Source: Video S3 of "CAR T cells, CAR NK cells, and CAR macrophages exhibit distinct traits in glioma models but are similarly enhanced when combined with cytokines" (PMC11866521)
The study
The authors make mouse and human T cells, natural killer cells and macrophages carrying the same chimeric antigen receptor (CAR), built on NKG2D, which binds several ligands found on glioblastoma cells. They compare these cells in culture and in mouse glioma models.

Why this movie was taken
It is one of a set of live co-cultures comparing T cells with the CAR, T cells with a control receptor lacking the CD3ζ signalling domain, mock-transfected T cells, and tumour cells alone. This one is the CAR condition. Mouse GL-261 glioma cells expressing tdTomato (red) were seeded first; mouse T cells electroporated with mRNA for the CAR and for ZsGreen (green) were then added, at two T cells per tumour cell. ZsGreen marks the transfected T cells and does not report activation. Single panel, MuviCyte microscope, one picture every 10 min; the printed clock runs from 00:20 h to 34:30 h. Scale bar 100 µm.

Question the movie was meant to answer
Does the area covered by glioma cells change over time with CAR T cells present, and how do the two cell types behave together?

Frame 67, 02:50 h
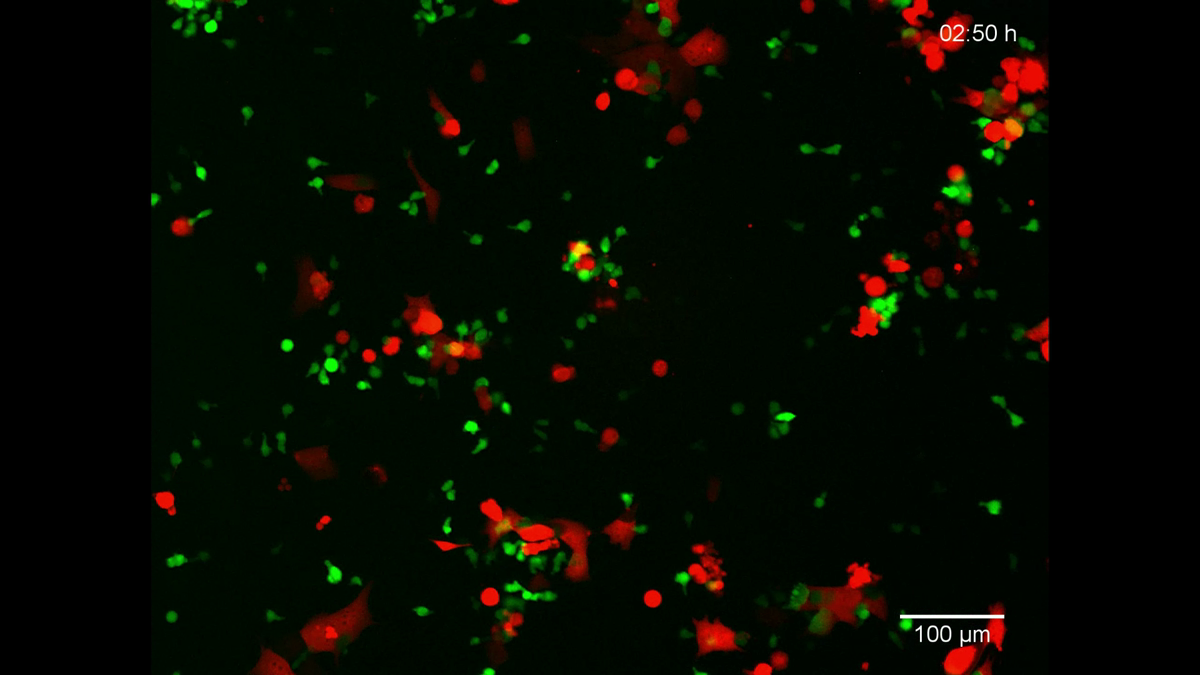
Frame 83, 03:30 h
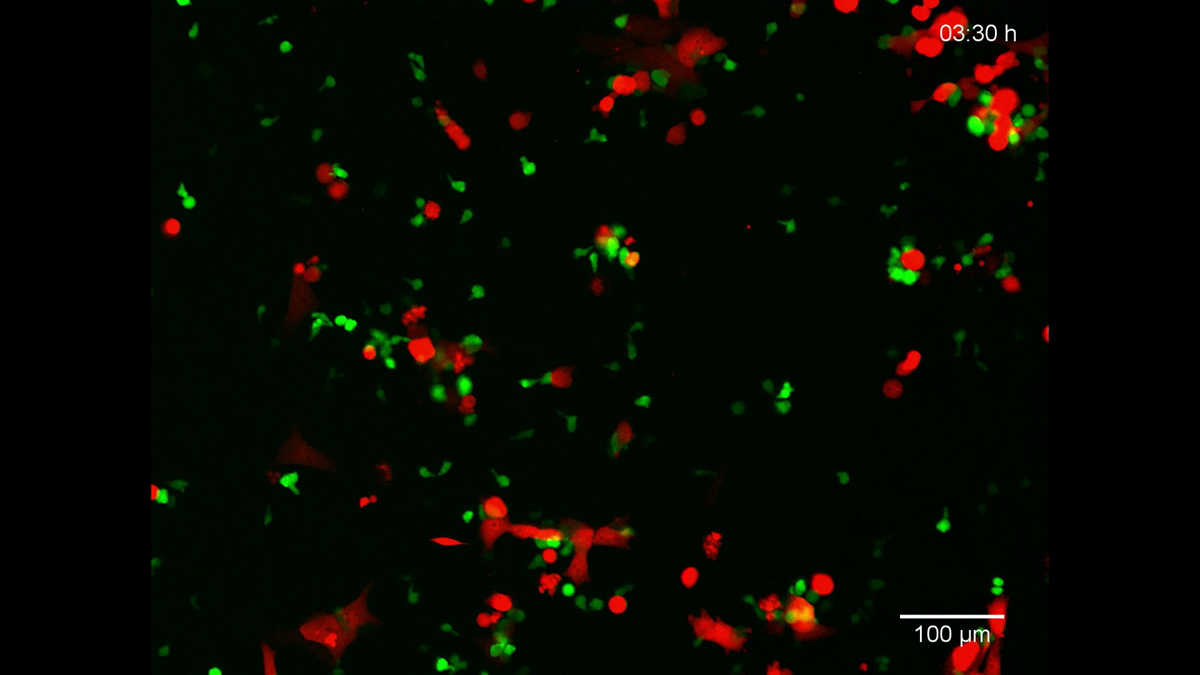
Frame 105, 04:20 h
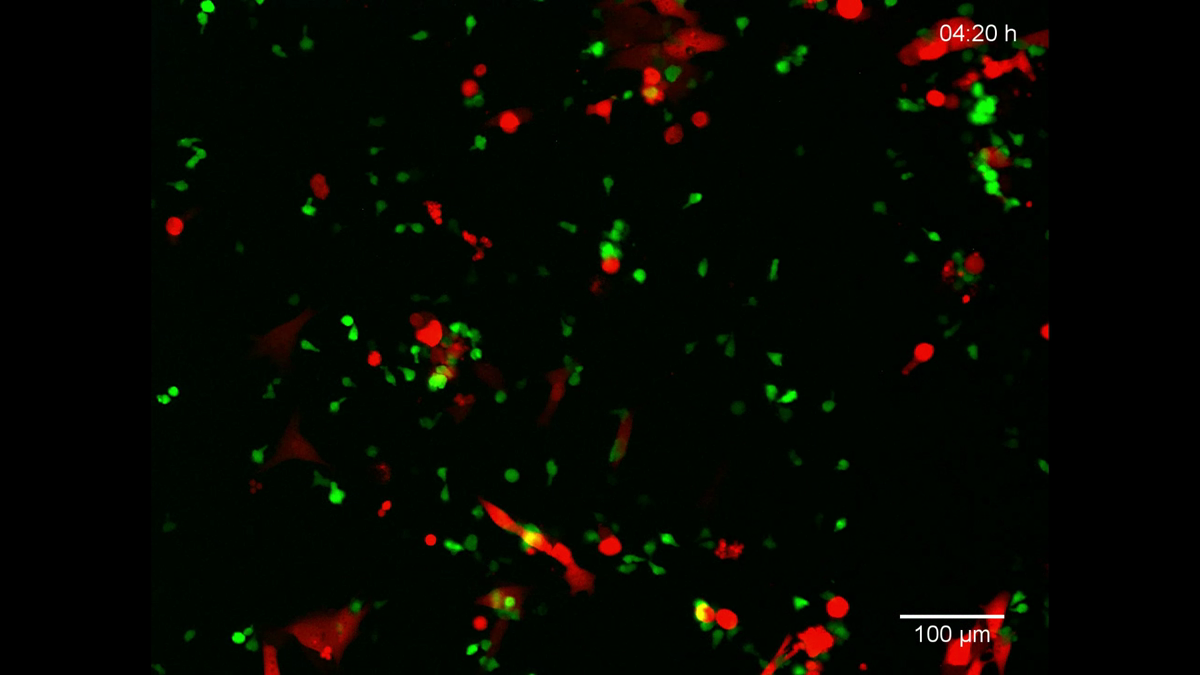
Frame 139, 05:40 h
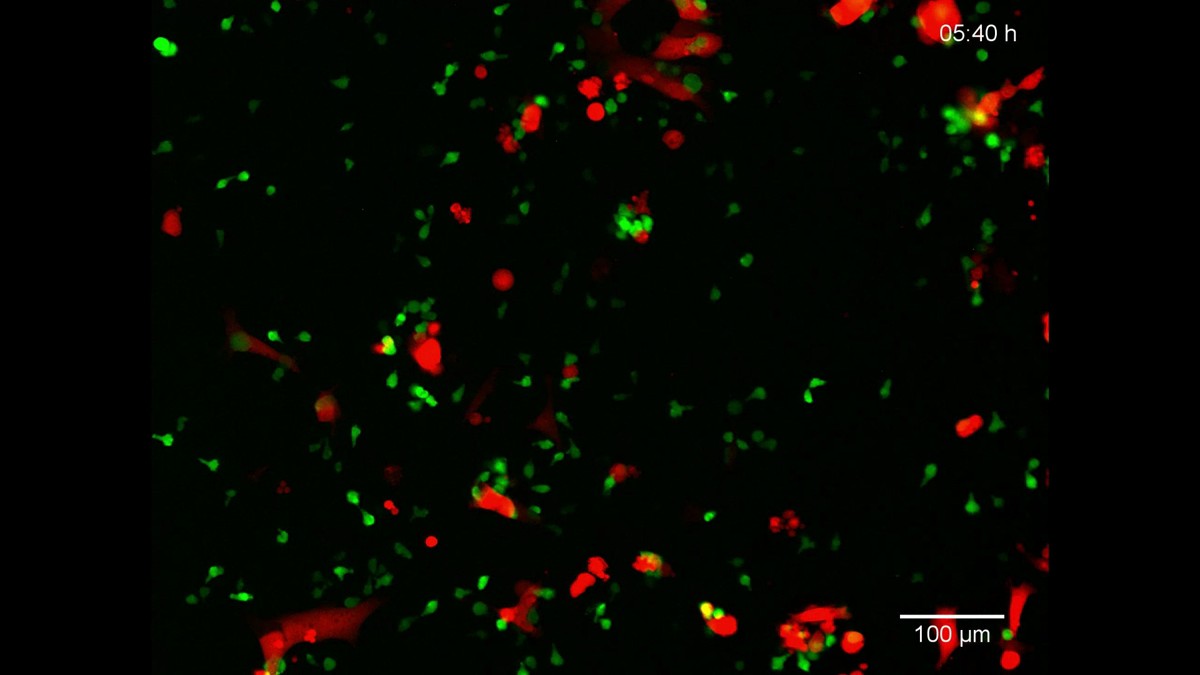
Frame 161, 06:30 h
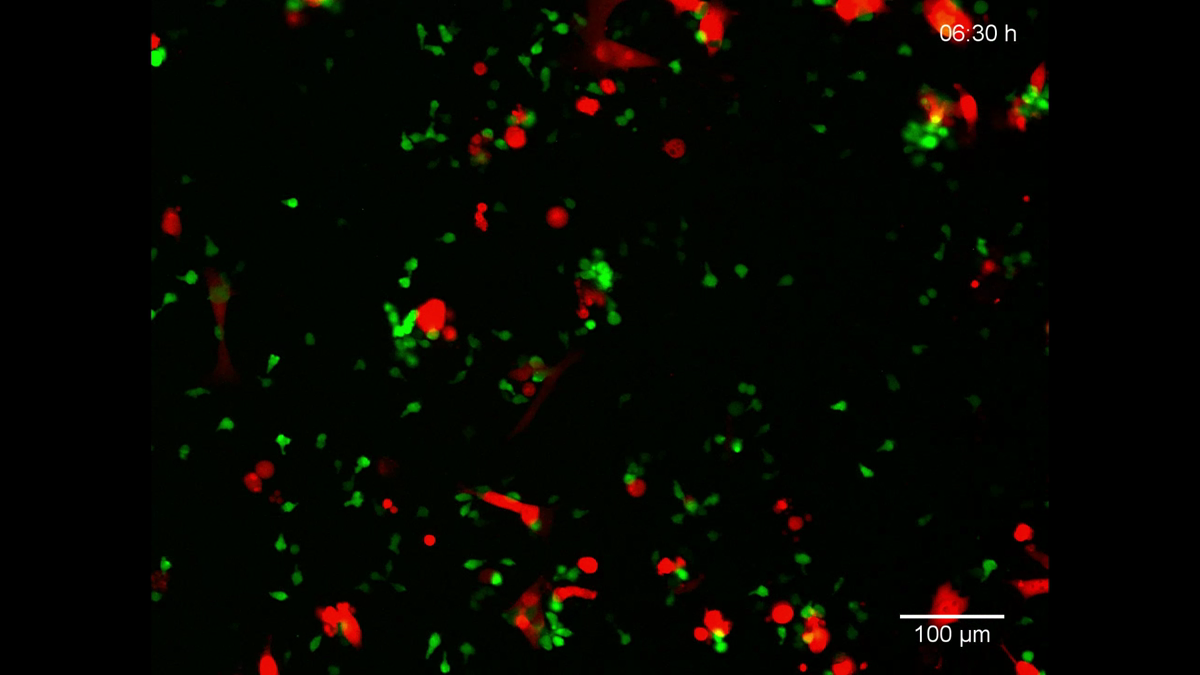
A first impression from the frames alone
The corpse of a lysed glioma cell keeps some tdTomato and stays put for about a day while intact-looking bodies drift. Seen: after the lobed cell loses most tdTomato at 02:50 h, a dim, nucleus-sized remnant recurs within about 10-20 µm of the same spot in nearly every sampled close-up to about 30 h, then shifts only slightly. Other dim residues, such as the one above the central body and the one at lower right, also hold position for hours. Bright rounded bodies, which look intact, shift by tens to hundreds of µm. Known: soluble protein should leave a ruptured cell quickly. Inference: part of the tdTomato is trapped, for example in the nucleus or in cross-linked cytoplasm, and the remnant stays glued to the dish. If so, anchorage and viability separate in an unexpected direction: late in the movie the anchored bodies are corpses and the loose ones may be alive. T cells pass without clearing the remnant, as expected with no phagocyte present. Such ghosts could also inflate tumour area at low thresholds. Identity across pictures is inferred from position.

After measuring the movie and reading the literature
A burst tumour cell leaves a day-long remnant
One glioma cell among killer T cells swelled into a ball, lost nearly all of its red dye within ten minutes and left a faint blob that stayed near the same place for about 27 hours; only 1 of 15 such disappearances counted in this movie did so, and bright bodies can sit still too.

What cannot be shown comes first. There is no death dye, nuclear marker, wash or late macrophage addition, so lysis, the retained material and adhesion are inferred. And the long-lived remnant is one case: of 15 isolated bright bodies that vanished within one interval, two left a dim body and one lasted. Some of the 15 may simply have drifted away.

That one case is real. A very bright glioma cell retracts, becomes lobed, swells into a smooth sphere and loses its signal in one 10-minute interval, keeping about 2-5% of a clipped, hence underestimated, starting value. The residue begins as a granular crescent on a dim disc, within the former sphere, and can be followed almost without a gap through the distinct pictures. Its median position changes by about 20 µm or less from 3 to 30 h, stage movement included; single pictures scatter more. It then shifts about 28 µm. Its red falls by a third over about ten hours and then holds, but background red rises in both killing movies and little in the others, so display scaling or released dye makes a decay rate unsafe. It is not green, and T cells seldom lie on it. The reader's refutation, different bodies passing through, fails up to 30 h.

In the NK movie 2 of 20 vanishing spheres left residues still faintly visible six hours later. The other CAR T residue was gone from its site in about an hour. Four non-killing movies gave no convincing case among 15 candidates, but few cells die there.

The broader contrast does not hold as a rule. A first tracking test gave equal movement for dim and bright tracks in this movie. A second found dim objects somewhat likelier than bright ones to be at the same place three hours later (0.15 against 0.09 and 0.06), but in the NK movie small bright bodies stayed as well as dim ones did (0.49 against 0.44), with large bright ones at 0.30. Several large bright bodies stay near one place for hours. Brightness and drift do not report viability, so the proposed inversion of anchorage and viability is unsupported.

The best explanation is ordinary: lytic death with a small insoluble or enclosed residue on the dish. Fig. 1G plots confluence only, and the text read does not mention remnants. Isolated dim objects are at most about 4% of starting area at 24 h, 8-34% of what remains. The nearest published result is the GFP-holding, anchored footprint of apoptotic cells; shrunken corpses after rupture are also known. What is left as new is duration in one cell.

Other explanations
1. Different bodies passing through. Against: picture-by-picture continuity. About 0.03 up to 30 h; identity after 30 h is less certain.
2. Sealed adherent vesicles or an apoptotic 'footprint of death', or an older residue hidden under the saturated sphere. For: granular crescent; footprints can hold free GFP. Against: compact disc, not thin branches or vesicles of about 2 µm. About 0.1; the hidden older residue cannot be excluded.
3. Living dim cell or T cell. Against: no spreading in 27 h, no green. About 0.02.
4. Display artefact. Background red rises 0 to 24 here and 1 to 28 in the NK movie, but 0-4 in the four others. Rescaling or released dye could do this; it undermines any decay rate, not the object's presence.
5. General rule that anchored means dead and loose means alive. Viability untested; bright bodies also stay put. About 0.05.

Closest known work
Nearest: PMC12528690 (opened by keyword). Dying adherent cells leave a substrate-anchored 'footprint of death' that retains free GFP, while apoptotic bodies often dissipate. Same: fluorescent material stuck at the death site. Differs: apoptosis by drug or virus, thin branches and vesicles formed on retraction, not a compact body left after sudden dye loss. 
PMC10307625 (opened by keyword): pyroptotic macrophages burst to leave shrunken corpses. Differs: cell type, trigger, no day-long tracking in the passage read.
PMC12401683 (opened by keyword): NINJ1 regulates rupture and content release of apoptotic bodies; related mechanism only.
PMC8410835 (abstract only): CTL hits cause membrane pores and nuclear envelope rupture.
Left as new: only the duration, about 27 h near one place beside CAR T cells, in one cell.

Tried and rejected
Whole-field phase correlation gave runaway drift; dropped. First object tracker was contaminated by clock and scale bar, and showed equal 3-h displacement for dim and bright tracks (14.6 and 15.0 px) in this movie, against the claimed contrast; masked and repeated in another form. Distance to the dim residue above the central body was unreliable, because that tracker followed its prediction after 30 h; not used as evidence. First local tracking latched onto bright neighbours at 10.8 and 16-18 h; replaced by bright-masked tracking. Ghosts as a large absolute inflation of tumour area: rejected.

